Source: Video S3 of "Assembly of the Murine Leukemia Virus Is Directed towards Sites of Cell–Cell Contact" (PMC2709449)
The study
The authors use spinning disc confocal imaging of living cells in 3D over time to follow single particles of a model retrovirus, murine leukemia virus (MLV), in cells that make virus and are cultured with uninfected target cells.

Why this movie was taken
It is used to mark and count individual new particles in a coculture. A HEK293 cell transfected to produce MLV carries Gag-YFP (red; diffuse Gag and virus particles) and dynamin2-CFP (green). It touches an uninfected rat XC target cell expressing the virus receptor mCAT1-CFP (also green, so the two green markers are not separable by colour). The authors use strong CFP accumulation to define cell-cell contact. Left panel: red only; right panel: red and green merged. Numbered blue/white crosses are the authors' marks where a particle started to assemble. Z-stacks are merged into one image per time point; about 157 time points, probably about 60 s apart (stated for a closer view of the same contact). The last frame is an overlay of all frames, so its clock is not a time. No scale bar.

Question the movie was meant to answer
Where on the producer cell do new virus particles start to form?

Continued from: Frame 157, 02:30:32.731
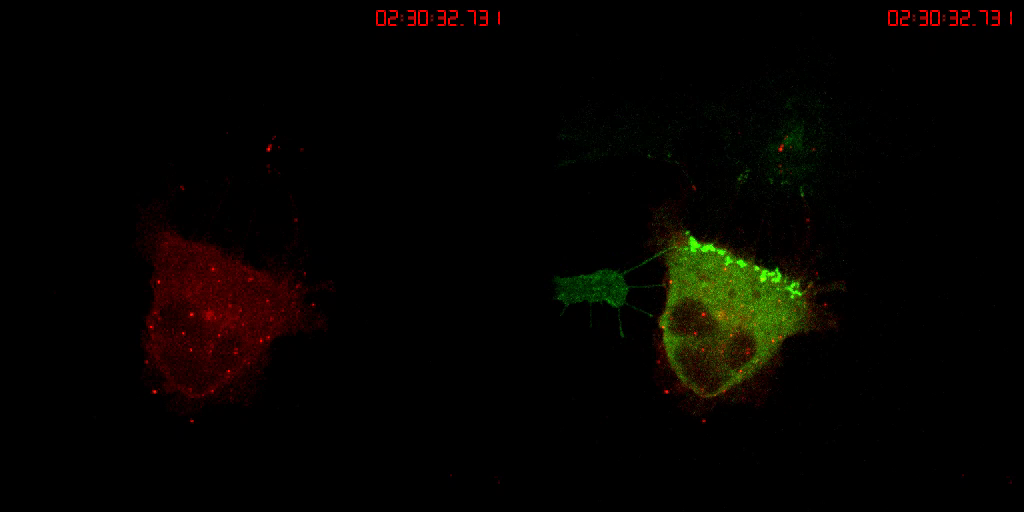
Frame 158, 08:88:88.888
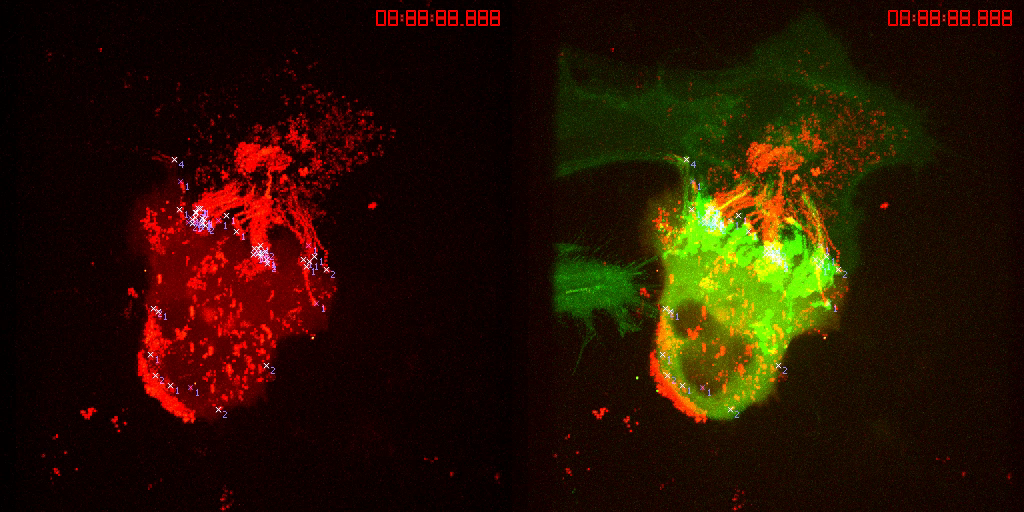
Over the whole recording, the producer concentrates new assembly in a small part of its surface: the contact. This frame overlays all time points, so it shows where events happened, not when. Of about 52 starts, some 18 crowd the patch at the beaded-strand end and 13 the middle patch, with six at the mark 1 end. Six more lie between the patches or out on strands. Only about nine lie on the flanks, rear or nuclear area, although the contact makes up roughly a sixth of the cell's outline. This is consistent with engaged Env raising Gag nucleation, which this movie does not test.

Gag signal fans from the hotspots along the gap strands into the target's central cluster and scattered spots beyond. The fan is the summed path of particles that left the contact for the target. No comparable fan reaches the second cell. Several free-surface particles leave only short traces, having stayed close to where they formed. The thick Gag band along the rear has few marks, so it probably reflects retained, shifting particles: accumulated virus is a poor guide to where assembly starts.

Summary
The HEK293 producer makes Gag in its cytosol; at the plasma membrane Gag is known to multimerise into budding particles. The contact with the XC target already existed at 0 minutes, with CFP patches probably containing mCAT1 gathered by Env. From 2 to 73 minutes new starts recurred mainly at these patches, with occasional starts on the rear, flank or nuclear area. None is marked afterwards, although diffuse Gag stays high; whether assembly slowed or scoring became harder cannot be told.

Particles had different fates. Spots at mark 1, on the flank and over the nuclear area stayed in place to the end. Spots from the contact left it: most that moved in the gap went toward the target, some followed for more than half an hour. The authors' close-up of this contact tracks individual particles the same way.

The producer contracted throughout, losing about a third of its projected area, so a gap opened and strands spanned it, clear from 63 minutes. By 137 minutes some strands had lost CFP but kept Gag-YFP, and the farthest one was fading by 150 minutes. A second CFP-positive cell, with a broad front by 103 minutes, kept a filopodium on the producer from about 123 minutes without forming its own strong patch.

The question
New particles start mainly at the contact, a small part of the producer's surface, but not exclusively there. About 43 of 52 marked starts lie at the contact or on its strands, which occupies roughly a sixth of the cell's outline. They crowd the beaded-strand end and the middle patch, with fewer at the mark 1 end. About nine lie on the flanks, rear or nuclear area, including the first two. The bias is already visible in the first 16 minutes.

The movie answers clearly for this one cell, partly in general. Overlapping marks make the count approximate, the projection hides height, and the starts were scored by the authors. It does not show why the contact is preferred. A companion movie with Env lacking its cytoplasmic tail is reported to lose the bias, although receptor patches still form there, so Env's tail is a strong candidate.

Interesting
1. Assembly hotspots outlast membrane shape. Starts recur at the same patches while these change between loops, fingers and clumps. A stable Env, lipid or cortical platform could explain this. Recurrence is fairly certain, the cause unknown. Label Env and actin, and compare receptor-negative targets.

2. Bridges change composition. CFP withdraws to the target's edge by 130–137 minutes while Gag-YFP lines remain. The producer's margin recedes over the same period, so these are probably producer extensions drawn out by contraction, exposed as target filopodia retract; or receptor may leave a persisting bridge. The change is clear; I am moderately confident of the first reading. Label each cell's membrane separately and follow with correlative electron microscopy.

3. Gag-YFP gathers beside the nucleus. A diffuse patch, not evident at 0 minutes, is faint by 10–20 minutes, compact by 38 and still there at the end. It could be Gag on endosomes or lysosomes, or aggregated near the centrosome. I am fairly sure it exists, unsure of its identity. Test it with organelle markers, and with photoactivated Gag to see whether it feeds assembly.

